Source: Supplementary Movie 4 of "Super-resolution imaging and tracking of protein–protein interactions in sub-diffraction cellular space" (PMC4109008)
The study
The authors develop a method combining bimolecular fluorescence complementation with PALM to image and track interacting protein pairs, and apply it to the actin homologue MreB and the elongation factor EF-Tu in Escherichia coli. They also track MreB and EF-Tu separately.

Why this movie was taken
The main tracking was done at 50 Hz; this time lapse follows MreB alone at a much longer interval. A live E. coli cell is filmed. MreB is probably the plasmid-expressed internal (sandwich) fusion to mEos3.2 that the methods describe for MreB tracking. mEos3.2 is converted from green to red by 405 nm light and excited at 561 nm, so bright spots report converted MreB-mEos3.2. For tracking, cells were held under an agarose pad. Single greyscale panel, 120 frames, no printed clock or scale bar. The caption gives a 2.5 s interval (about 5 min in total), but its stated 80-fold speed-up at 20 fps would imply 4 s per frame, so timing is unsure.

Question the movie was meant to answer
Do individual MreB molecules change position over this longer time scale, and if so how fast and in what direction relative to the cell's long axis?

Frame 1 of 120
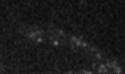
MreB, the bacterial actin homologue, is held here in discrete spots rather than spread evenly through the cytoplasm. In other work on E. coli, ATP-bound MreB forms short antiparallel double filaments on the inner face of the cytoplasmic membrane. Through RodZ, MreC and MreD, these filaments connect to the wall-building enzymes RodA and PBP2. New peptidoglycan synthesis, rather than treadmilling, pushes the filaments around the cell's girth at roughly nanometres to tens of nanometres per second, and this keeps the growing rod straight and even in width. At 50 Hz such a slow molecule would look still, so sampling every few seconds tests whether it creeps, and whether it does so across or along the long axis.

Only photoconverted MreB-mEos3.2 is visible, so each spot samples one or a few molecules of a larger, dark population. Several compact spots, including an isolated one near the middle of the group, suggest MreB that stayed nearly fixed during the exposure, probably in membrane-bound filaments; freely diffusing monomers would blur into haze. Fainter, elongated patches may be several unresolved molecules, or MreB out of focus. The spots follow a curved band, but no envelope is visible, so the cell's edges and axis, and which cell owns the denser cluster at one end, remain uncertain. Motion cannot yet be judged.

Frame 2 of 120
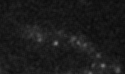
Part of the MreB population stays anchored for at least one interval. The isolated spot keeps its position and brightness, and the neighbouring spots along the middle of the band largely hold their places. Even a monomer diffusing in the membrane, at roughly 0.1 µm²/s, would wander about a micrometre in 2.5 to 4 s, so these molecules are probably built into filaments. Synthesis-driven motion is not excluded: at 10 to 30 nm/s it would cover only about 25 to 120 nm, less than the width of one blurred spot.

Other MreB signals do not last. The crowded cluster at one end thins to a few distinct spots, and the elongated patch beside it becomes rounder, which fits one of several overlapping molecules going dark. Bleaching or blinking of mEos3.2 probably explains most losses, though unbinding from filaments or movement out of focus would look the same. No direction of travel can be assigned yet.

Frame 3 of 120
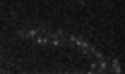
MreB becomes visible at new sites while the anchored molecules stay put. Beside the isolated spot, which is still in place but slightly dimmer, a compact spot appears next to an existing neighbour that also persists and brightens. Farther along, another spot stands out where there was only diffuse signal. The new spot lies about one and a half spot-widths from its neighbour, roughly 0.45 µm if the cell is 1 µm wide, so arriving from there would need more than 100 nm/s, much faster than synthesis-driven movement. With the neighbour still present, this looks like another molecule becoming visible, not a filament travelling.

New conversion or recovery of mEos3.2 from a dark state could light up MreB already in a filament; a diffusing monomer captured by a filament would look the same. At the crowded end, signal extends again beside the rounded patch, so the earlier loss there may have been reversible blinking rather than bleaching. The mid-band spots largely hold position, giving no consistent direction of travel.

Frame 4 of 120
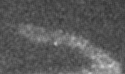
The cell bodies themselves become visible for the first time, and they place MreB at their boundary. A diffuse glow fills a bent band with a rounded end, and the isolated spot, still in its earlier position, sits on the band's edge, on the inner side of the bend. That fits MreB held at the membrane, although a projected image cannot prove it. The band keeps much the same width past this spot, so no constriction or junction between cells marks its site; the crowded far end, where another cell body seems to adjoin, is where ownership of the spots stays uncertain.

MreB probably did not leave its filaments to flood the cytoplasm: the empty surroundings brighten too, which points to a change in illumination or display scaling. A 405 nm conversion pulse could do this, adding autofluorescence and freshly converted diffusing molecules to the cell glow. Several mid-band spots still show at their old sites, so spots lost in the haze cannot be counted as unbinding. The local long axis can now be judged roughly, but no anchored spot clearly moves along or across it.

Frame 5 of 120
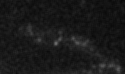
MreB stays bound at several sites after the cell-wide glow of the last frame vanishes. That glow lasted a single frame and faded both inside and outside the cells, which supports a brief illumination or conversion pulse rather than MreB leaving its filaments. The isolated spot at the cell edge has not visibly shifted across four intervals, about 10 to 16 s. Motion at 30 nm/s would carry it 300 nm or more, probably enough to see. It may be stalled or slow, but circumferential motion at a cell's edge runs partly along the viewing direction, so the projection could hide it.

Two more spots now stand out beside it, and the three span most of the cell's width. They could be molecules in one or several filaments running around the girth, but three points cannot establish a ring. Spots now clear elsewhere may be freshly converted MreB or molecules the glow had masked, so they are not evidence of travel.

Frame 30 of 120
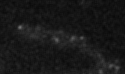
MreB now shows both behaviours expected of it: one molecule is stalled while another crosses the cell. Near mid-cell, MreB sits at the inner edge of the bend in frames 13 to 18, then shifts steadily across the width, past the midline by about frame 26 and toward the outer edge by frame 30. If the cell is 1 µm wide, it covers about 0.7 µm in 12 intervals (30 to 48 s), or 15 to 24 nm/s, with almost no movement along the axis. That is the pace and direction of a filament driven around the girth by wall synthesis. The signal is stretched across the cell at frames 25 to 29, so several molecules of one filament, or a relay of blinking neighbours, may contribute.

The isolated edge spot does not move. It goes dark at frames 11 and 21 to 23 and returns to the same site until frame 26, so over some 60 to 100 s its filament is probably stalled. From frame 27 signal lies about one spot-width farther in, an abrupt change that fits one molecule going dark and another appearing.

A spot near the apparent pole has held still since frame 20. In other work MreB is depleted from poles (PMC6052060), so this may be subpolar, or aggregated fusion protein. The glow recurred every fourth frame except 24, supporting scheduled conversion pulses that replenish visible MreB.

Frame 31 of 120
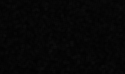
MreB's behaviour cannot be read over this interval, because the spots at the polar end and along mid-cell all vanish together with the faint cell glow. The cell-free surroundings darken too, so the likeliest cause is a missed or blocked 561 nm exposure. Even brightened, the frame shows only noise, with no clear spot at a previous site. Filament disassembly would release MreB into the cytoplasm as haze without dimming the surroundings, and independent bleaching or blinking would rarely silence every molecule at once.

The MreB filaments are therefore probably still there, unseen. If excitation was off, the converted mEos3.2 was also spared bleaching, so spots returning at the same sites would argue for continued anchoring. At 10 to 30 nm/s, a moving filament would cover roughly 50 to 240 nm between frame 30 and the next frame.

The lapse falls between the regular glows, so it is probably a separate fault in illumination and does not weaken their reading as conversion pulses.

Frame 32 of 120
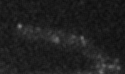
MreB reappears in the regions it occupied before the dark frame: the apparent pole and several sites along mid-cell. Cell haze and background return with it, supporting interrupted excitation rather than filament disassembly. Over the two intervals since frame 30, about 5 to 8 s, a monomer diffusing in the membrane would typically wander over a micrometre, so the compact polar spot most simply reflects MreB that stayed anchored. A replacement molecule in the same structure is possible.

The MreB that was crossing mid-cell now lies about 0.1 µm closer to the outer edge, as expected if it kept its earlier pace of 15 to 24 nm/s through the dark frame. The inner signal beside the old edge site has not moved, and the edge site itself stays dark, which again favours separate molecules there over one travelling filament. Farther from the pole, MreB forms a short streak across the cell, brightest at the outer edge; it may be one filament lying around the girth or two neighbours. The faint haze between spots may be unbound, diffusing MreB, out-of-focus molecules or autofluorescence.

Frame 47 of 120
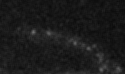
MreB moves across the cell near the pole while a neighbour stays put. From frames 37 to 46 a signal about 1 µm from the apparent pole shifts steadily from the inner side of the midline to its outer side, then holds at frame 47. If the cell is 1 µm wide this is about 0.4 µm in 9 intervals (22 to 36 s), or 11 to 17 nm/s, with a smaller shift along the axis. An MreB spot under 1 µm away moves less than 0.1 µm from frames 38 to 44, so drift of the cell cannot explain it. A filament driven around the girth fits best, although the signal is elongated at frame 45 and blinking neighbours may contribute. Farther along the cell another signal creeps toward the outer edge, about 0.3 µm in frames 36 to 47, in the same direction.

Over these 15 intervals (38 to 60 s) the rest of the visible set has largely turned over. The polar spot was last seen at frame 34, before a second, partial lapse of excitation at frame 35. Others stay put for two or three frames and then vanish, which fits bleaching or blinking of mEos3.2, though unbinding would look the same. The glow recurs at 36, 40 and 44, as scheduled conversion pulses would.

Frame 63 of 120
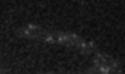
MreB still sits in stable structures, but over 16 intervals (about 40 to 64 s) its visible sites have mostly changed, and few of frame 47's spots have a clear counterpart. Near the pole, one MreB spot at the outer edge keeps its place from frame 52 and another at the midline from frame 57, so these molecules are probably anchored for 15 to 44 s. An outer-edge spot at mid-cell dims at frame 61 and recovers at the same site, as expected of mEos3.2 blinking within one filament.

Other MreB shifts, all across the cell. A patch near mid-cell moves about 0.15 µm toward the midline between frames 58 and 63. Farther from the pole, a signal shifts about 0.2 µm toward the outer edge between frames 60 and 62, then stops. Where the earlier polar-end crossing took place, brightness passes again from the inner to the outer side of the midline between frames 48 and 54. Filaments moving at a few tens of nanometres per second could do all three, but the signals are short-lived or elongated, and pairs of blinking molecules would look the same.

The glow returns every fourth frame, from 48 to 60, as scheduled conversion pulses would. A mid-cell spot first clear at frame 61 may be newly converted MreB.

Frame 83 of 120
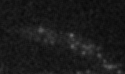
MreB again travels across the cell, this time from the outer edge inward. In the half of the cell farther from the rounded pole, a signal sits at the outer edge until about frame 67 and then shifts steadily toward the midline by frame 79. If the cell is 1 µm wide this is about 0.4 µm in 12 intervals (30 to 48 s), or 8 to 13 nm/s, with little movement along the axis. A filament driven around the girth would do this, and its direction is opposite to the crossings of frames 18 to 30 and 37 to 46. The signal is dim and lies among other spots, so a chain of blinking neighbours remains possible.

Other MreB stays anchored. A spot at the outer edge of mid-cell keeps its place from frames 79 to 83, and a broader patch toward the pole does too, probably several molecules in or near one filament. On the inner edge, a compact spot appears at frame 80 with the conversion glow, holds still through 82, then all but disappears at 83 without moving off. That abrupt on and off fits a newly converted molecule bleaching or blinking, although unbinding is possible. The streak at the crowded end at frame 83 replaces a differently arranged group, so it probably reflects several molecules, not one travelling filament.

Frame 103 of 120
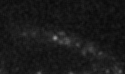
MreB crosses part of the cell and then stops. About 3 µm from the apparent pole, a signal near the inner edge moves to the midline between frames 82 and 90, about 0.35 µm in 20 to 32 s, or 10 to 16 nm/s if the cell is 1 µm wide, and then holds there until frame 97. Beside it, the bright inner-edge spot that had dimmed at frame 83 recovers and stays at one site to frame 91, so the cell itself did not shift. This looks like a filament that ran around the girth and paused. In Bacillus subtilis, runs of MreB often end in pauses or reversals (PMC11208587).

A bright MreB spot appears at nearly the same place at frame 100, together with the one-frame glow, and shifts little through 103. This is good support for a conversion pulse lighting up MreB already in a filament, perhaps the paused one, though capture of a newly converted monomer is possible. A dimmer spot farther from the pole keeps its site from 99 to 103, so it too is probably anchored.

Farther along, an outer-edge MreB signal shifts obliquely by under one spot-width between frames 99 and 102, then fades. A slow filament could do this, but blinking neighbours fit equally well. Otherwise the visible molecules have turned over again in these 20 intervals (50 to 80 s).

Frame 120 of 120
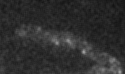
The clearest MreB movement of the movie comes now. The bright spot of frame 103 leaves the midline and moves smoothly to the inner edge by frame 111, then stays there to frame 114. If the cell is 1 µm wide, it covers about 0.35 µm in 18 to 28 s, or 12 to 19 nm/s, mostly across the cell and slightly poleward. Another MreB spot at the same distance from the pole, near the opposite edge, holds its place across the width from frames 106 to 112, so cell drift cannot explain the motion. One compact spot followed through every frame is hard to imitate by blinking, so this is probably a filament driven around the girth. Its direction is opposite to that of the signal that reached this part of the cell at frame 90; a reversal, or a second filament on the other face of the cell, would both fit.

Other MreB stays anchored. A mid-cell spot holds its place from frames 117 to 120, and a spot nearer the pole from 118 to 120. Farther along, MreB seems to hop sideways between frames 119 and 120, but both sites are lit at frame 118, so one molecule probably goes dark while another brightens.

Overall, some MreB filaments move across the cell at roughly 8 to 24 nm/s, in either direction, while others are stalled; none clearly travels far along the axis.

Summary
MreB polymerises into short filaments on the inner membrane. In other work these connect, through RodZ and MreCD, to the enzymes RodA and PBP2, and wall synthesis drives them around the girth, keeping the rod straight. Here MreB stayed in compact spots for about 5 to 8 min, at 2.5 or 4 s per frame, as expected of filament-bound molecules. Many were stationary: an edge spot returned to the same site, within about 20 nm, from frames 1 to 26 (60 to 100 s). Others crossed part or most of the cell's width, in about frames 18 to 34, 37 to 46, 67 to 79, 82 to 90 and 103 to 111. Most of the visible set turned over within tens of seconds, probably through bleaching, blinking and reconversion of mEos3.2, though unbinding is possible. A glow on almost every fourth frame supports scheduled conversion pulses; the dark frame 31 and dim frame 35 were excitation lapses.

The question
Yes, for some molecules. They change position slowly and mainly across the long axis. If the cell is 1 µm wide, the clear crossings cover 0.35 to 0.9 µm at about 8 to 24 nm/s, close to the 14 nm/s measured for E. coli MreB elsewhere (PMC7719821). Among spots followed for nine or more frames, several moved steadily across and none comparably along the axis; over 12 intervals, mean squared displacement was about four times larger across. Neighbouring spots that stayed still rule out cell drift. The best case is frames 103 to 111, one compact spot; in the others, blinking neighbours may contribute. The scale is assumed, the interval unsure, and projection hides motion near the edges.

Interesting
First, MreB crosses in both projected directions: toward the outer side of the cell's bend in frames 18 to 34, 37 to 46 and 82 to 90, and toward the inner side in 67 to 79 and 103 to 111. Filaments may travel either way around the girth, or one direction may be seen on near and far membranes. I am fairly sure of the directions and unsure of the cause. Three-dimensional or TIRF tracking would separate these, and blocking PBP2, which halts MreB motion in other work (PMC5854468), should stop the crossings.

Second, moving and stalled MreB coexist, and one signal crosses to the midline, pauses for frames 90 to 97, and is followed at nearly the same site by one moving back. In Bacillus subtilis, MreB filaments pause and reverse (PMC11208587), and only some bound PBP2 in E. coli moves (PMC7089770). Confidence that this is one filament reversing is low, because the signal is lost at frames 98 and 99. A brighter, longer-lived label would test it.

Third, MreB holds still near the apparent pole in frames 20 to 34 and 52 to 63. It could be subpolar filament, stalled where synthesis is low, or aggregated fusion protein; confidence is low. A chromosomal fusion at native level and a membrane outline would help decide.

